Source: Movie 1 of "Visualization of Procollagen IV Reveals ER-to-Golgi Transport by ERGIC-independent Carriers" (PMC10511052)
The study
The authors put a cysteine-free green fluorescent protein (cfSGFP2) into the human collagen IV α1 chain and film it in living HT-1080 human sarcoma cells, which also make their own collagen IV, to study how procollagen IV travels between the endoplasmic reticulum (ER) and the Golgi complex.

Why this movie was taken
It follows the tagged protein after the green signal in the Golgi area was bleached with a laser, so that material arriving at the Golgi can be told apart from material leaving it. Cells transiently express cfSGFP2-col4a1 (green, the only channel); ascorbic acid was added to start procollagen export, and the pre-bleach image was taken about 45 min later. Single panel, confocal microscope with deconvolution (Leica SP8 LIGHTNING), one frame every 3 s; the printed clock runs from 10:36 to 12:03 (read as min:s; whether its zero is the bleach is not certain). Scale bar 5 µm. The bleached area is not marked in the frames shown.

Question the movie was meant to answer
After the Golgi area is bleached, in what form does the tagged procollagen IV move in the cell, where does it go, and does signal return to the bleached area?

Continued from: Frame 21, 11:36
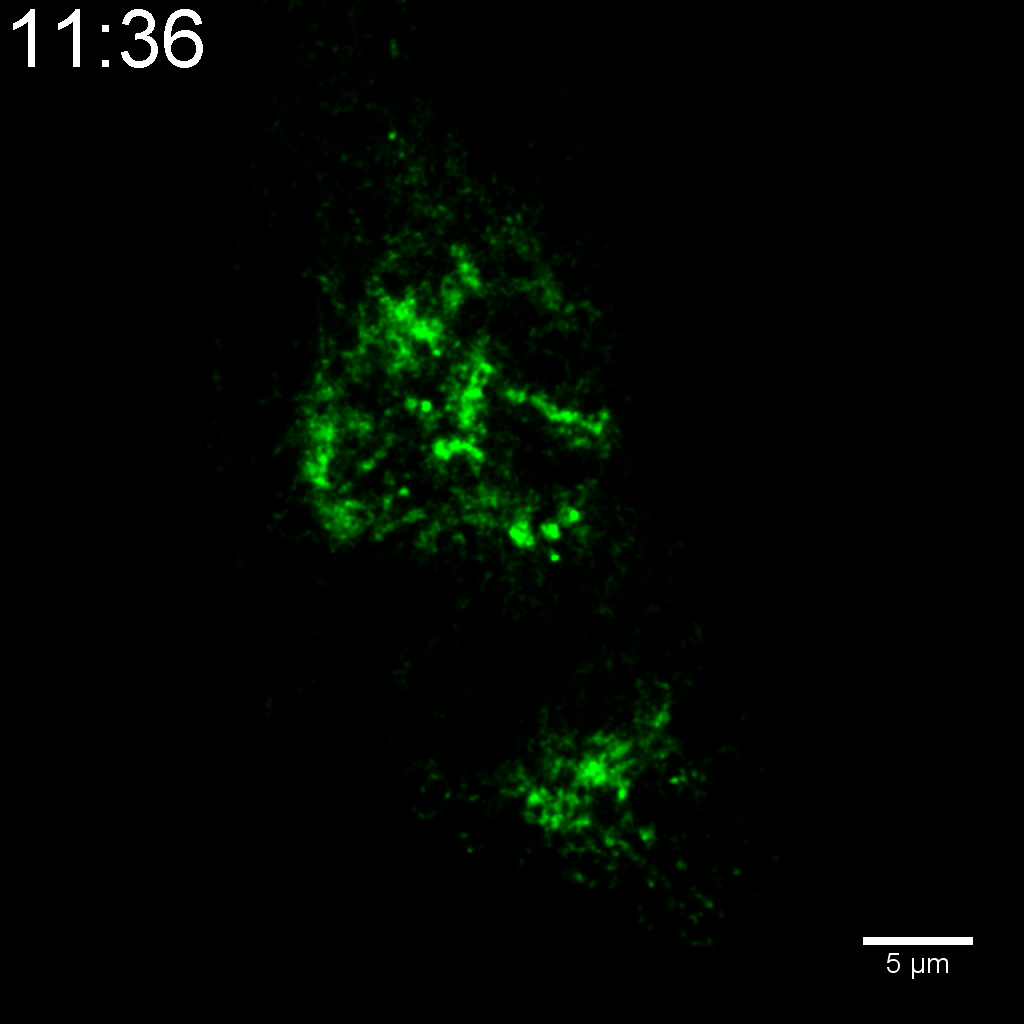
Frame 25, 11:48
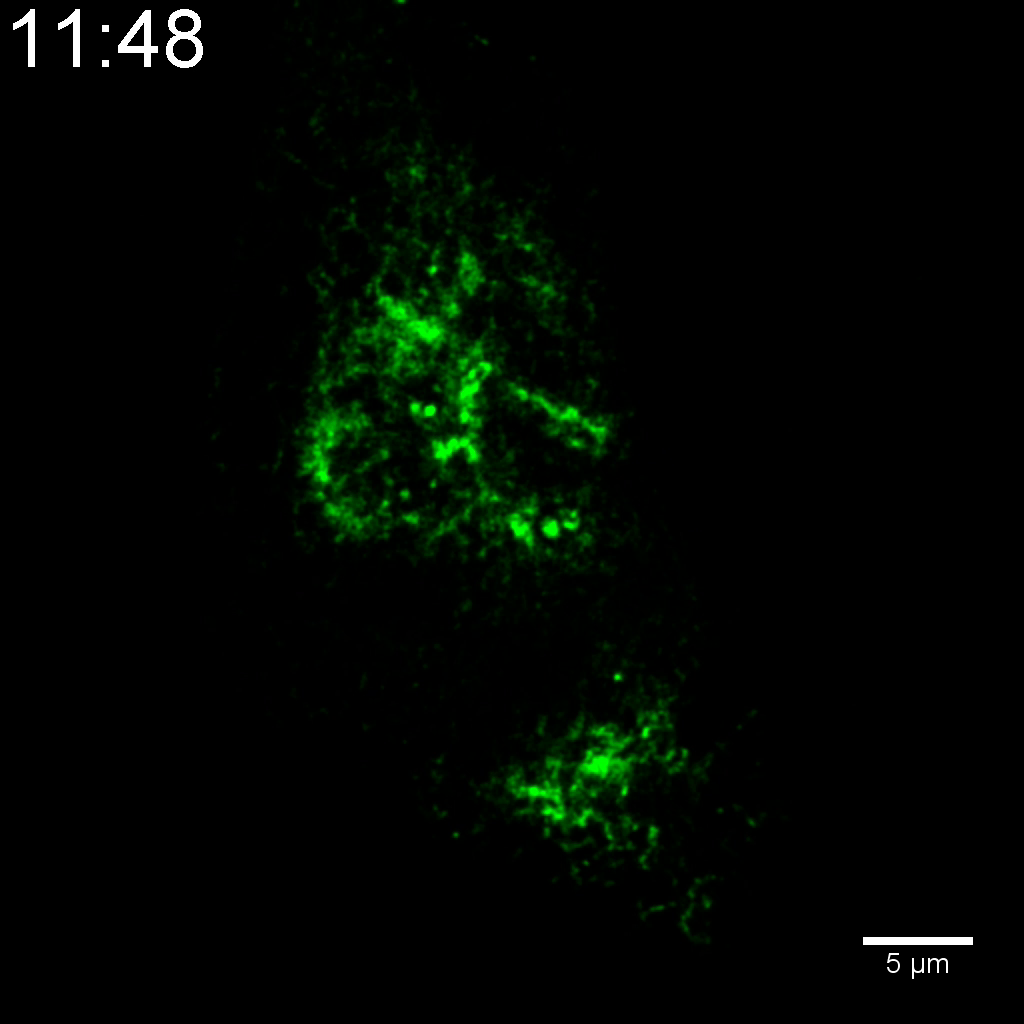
A procollagen carrier that had been paused beside the middle lower-edge body now runs out across the gap toward the separate mass, the longest outward path so far. It covers about 1.1 µm by 11:39, then roughly 3.2 µm in the next 3 s (about 1 µm/s, within motor range), slows to about 0.5 µm, and moves another 1.3-1.5 µm by 11:48, ending some 2-2.5 µm short of the mass. The slow drift noted at 11:36 was therefore probably a pause before motor engagement. Being the only bright spot on this line, it is likely one carrier, though at 11:45 it is replaced by two faint spots 0.9 µm apart, so splitting or a second carrier is possible.

Outward travel suits a secretory carrier leaving the Golgi, but the body it left has no proven identity, and that body does not clearly dim. A second carrier probably sets off deeper in the cell: a punctum appears at the edge of the bright patch in the upper central region at 11:45, and by 11:48 one stands about 1.9 µm away (roughly 0.65 µm/s). It could have left the patch or only passed it.

The cell-body pair stays two puncta, fitting tethered carriers. The innermost lower-edge body keeps its gain, but no wider recovery is evident.

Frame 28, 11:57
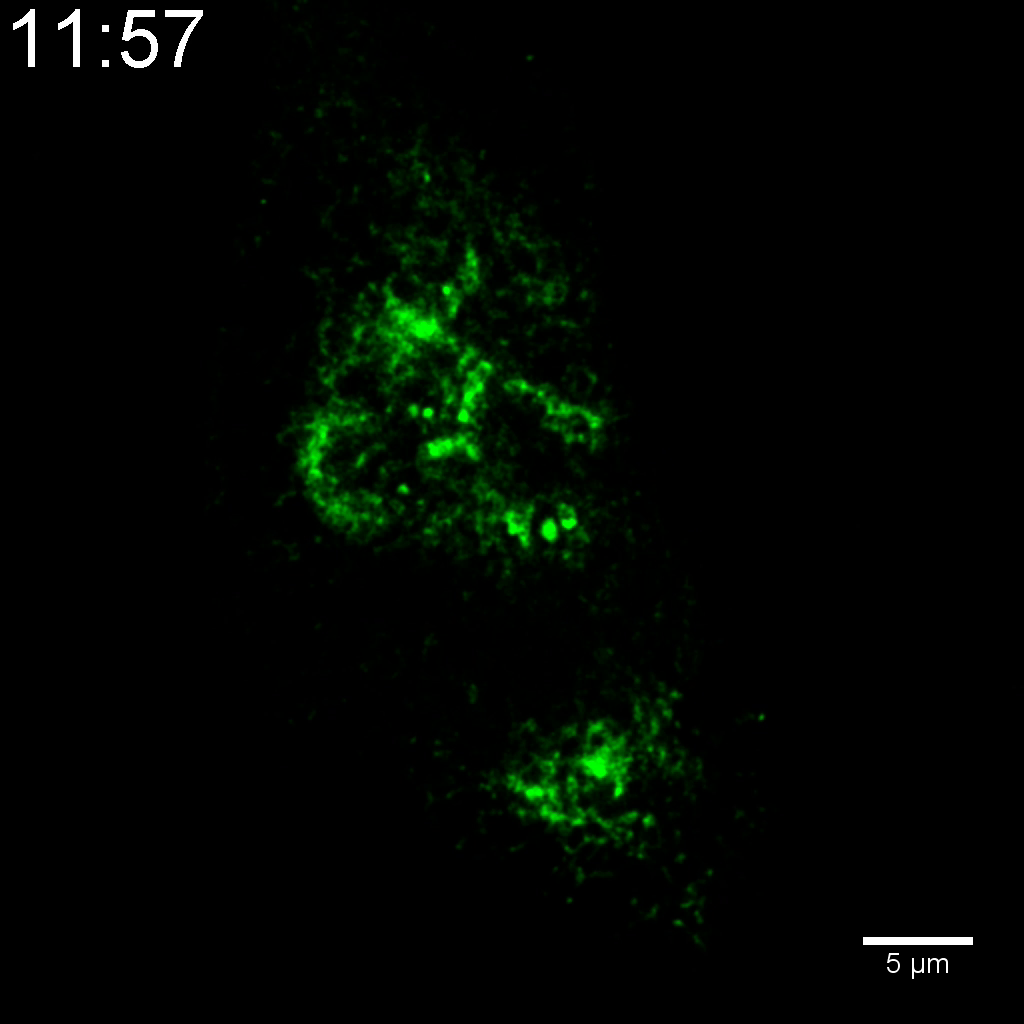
The small procollagen carrier near the bright patch in the upper central region stops moving away and curves toward a neighbouring compartment, the clearest approach of this interval. It shifts about 0.3 µm by 11:51, then 0.7 µm, then less than 0.3 µm, ending at the tip of a short, faint strand between the lower end of the upper upright element and the patch. It stays a distinct spot there, so it has probably docked or paused; cargo transfer is not shown.

At the lower edge, a faint punctum at 11:51 and a brighter one at 11:54 may be one carrier closing from about 2.6 to 1.9 µm from the middle body. At 11:54 it lies about as near the enlarged innermost body, so its target is unclear. By 11:57 it is gone and the middle body is slightly larger. Fusion could explain this, but so could focus loss and ordinary reshaping.

The innermost body remains about one and a half times its brightness before 11:12. The outward carrier cannot be followed past 11:48, and the separate mass does not clearly brighten, so its destination stays unknown. The cell-body pair keeps its spacing of 0.6-0.7 µm, again fitting tethered carriers. No wider recovery is evident.

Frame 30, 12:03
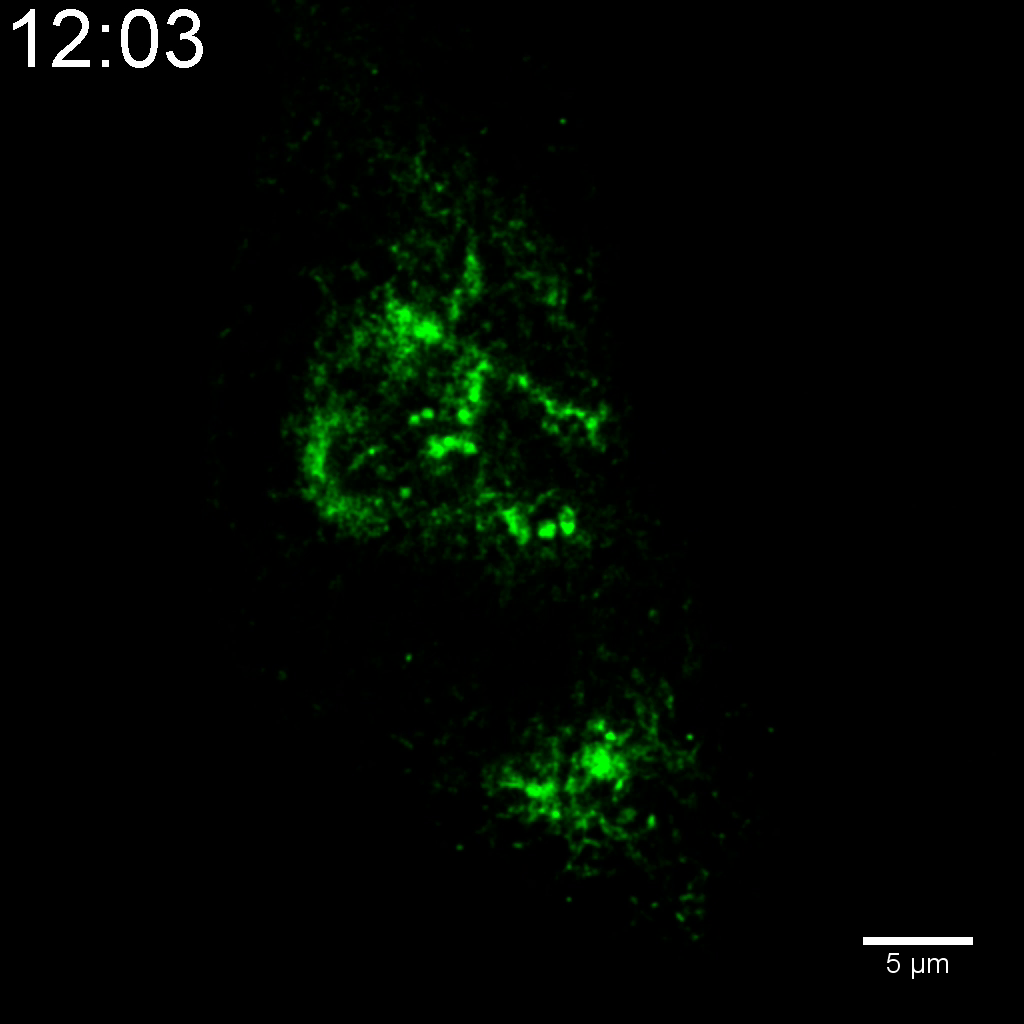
The procollagen carrier that seemed docked at 11:57 had only paused. It slides about 0.8 µm by 12:00 along the short strand that runs from the upper upright element toward the neighbouring bright patch, and is no longer distinct at 12:03. It may have merged with either compartment, but neither clearly brightens, so loss of focus fits equally well.

At the lower edge, the middle body rounds up again by 12:00, so its lengthening at 11:57 was probably reshaping rather than fusion. The cell-body pair swivels but keeps its spacing near 0.65 µm; this speaks against a tilting dumbbell and fits two tethered carriers or one compartment with two swellings turning in the focal plane.

Over these 87 s, then, tagged procollagen moves mainly as compact puncta with pauses, reversals and runs up to about 1 µm/s, probably on microtubules. Some approach larger, persistent compartments and others leave, but no approach ends in demonstrable cargo transfer. The one lasting local gain is in the innermost lower-edge body, still about 1.4 times as bright and over twice the area of its state before 11:12, from carriers, local rearrangement or focus. Signal over the cell body as a whole stays nearly flat. Regional recovery is not evident; without the bleached area marked, or ER and Golgi markers, slow or small recovery cannot be excluded.

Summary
HT-1080 cells fold procollagen IV in the ER, and ascorbate lets it leave for the Golgi. Over 87 s, most tagged chain stays in a faint, probably ER meshwork and in larger compartments that reshape but persist. A minor share moves in compact puncta, with pauses, reversals and runs of up to about 1 µm/s, probably on microtubules. One punctum crosses the gap inward from 11:00 and touches the innermost lower-edge body at 11:12. It probably detaches, touches the middle body at 11:18-11:21 and separates again by 11:24; the signal each body gains and loses is close to one carrier's worth, which fits reversible docking. The arrowed carrier runs along the cell body by 11:18, slows near the strand-like element by 11:24, and cannot be followed after 11:27. Between 11:36 and 11:48, a carrier paused by the middle lower-edge body probably runs outward, stopping short of the separate mass. Another stands about 1.9 µm from the upper bright patch at 11:48, curves back, slides along a short strand by 12:00 and is lost at 12:03. Proposed fusions did not hold up, and no approach ends in demonstrable cargo transfer. The innermost lower-edge body, however, more than doubles in area between 11:12 and 11:36 and stays enlarged.

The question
The movie answers this partly. Form is the clearest part: resolved moving signal is mainly in small, separate puncta (10:36-10:45, 11:03-11:24), with no visible tubule linking the arrowed one to other compartments, although fine or dim links could be missed. Destination is only suggested: carriers approach larger central compartments (11:12, 11:24, 11:57), while another probably leaves (11:36-11:48). Without ER and Golgi markers, neither direction can be called ER-to-Golgi or post-Golgi. Return of signal across a region is not shown: cell-body signal stays nearly flat, and the dark gaps between elements do not fill. In a companion movie from the same study, a dark area beside the nucleus gains about twofold relative to nearby cytoplasm in a similar time. The one lasting local gain here is the innermost lower-edge body, whose core is about 1.4-1.9 times as bright from 11:33 as before 11:12; this could be delivery, local rearrangement or focus. Without pre-bleach images or the bleached outline, slow or earlier recovery remains possible.

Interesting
1. Two cell-body puncta stay paired from 10:45 to 12:03, mostly 0.4-0.7 µm apart, drifting and swivelling together; they are barely resolved at 10:57, and one dims at 11:24 without disappearing. They may be tethered carriers or two swellings of one compartment. Confidence is high for the pairing, low for the mechanism. Fast volumetric super-resolution imaging, with tether depletion, could test this.

2. The innermost lower-edge body gains signal worth roughly four visible carriers between 11:12 and 11:36, while its neighbours change little. Unseen carriers may be unloading there, or nearby ER may be moving into focus. Some larger elements also look hollow: the top of the central upright element in most frames from 11:27 to 11:51, and the lower-edge body nearest the cell margin at 11:48. Confidence is high for the gain, low for its cause and for the hollowness, because deconvolution can create rings. Volumetric imaging with Golgi and exit-site markers, raw data and correlative electron microscopy would check.

3. The separate mass keeps a bright core in nearly the same place, with strands around it at 11:18. Faint signal along the cell margin runs around both the mass and the cell body, so they probably belong to one cell. The mass may be a stable ER accumulation or a distant Golgi element. Confidence is high for persistence, low for identity. ER, Golgi and plasma-membrane markers, plus selective bleaching of the core, would separate these.

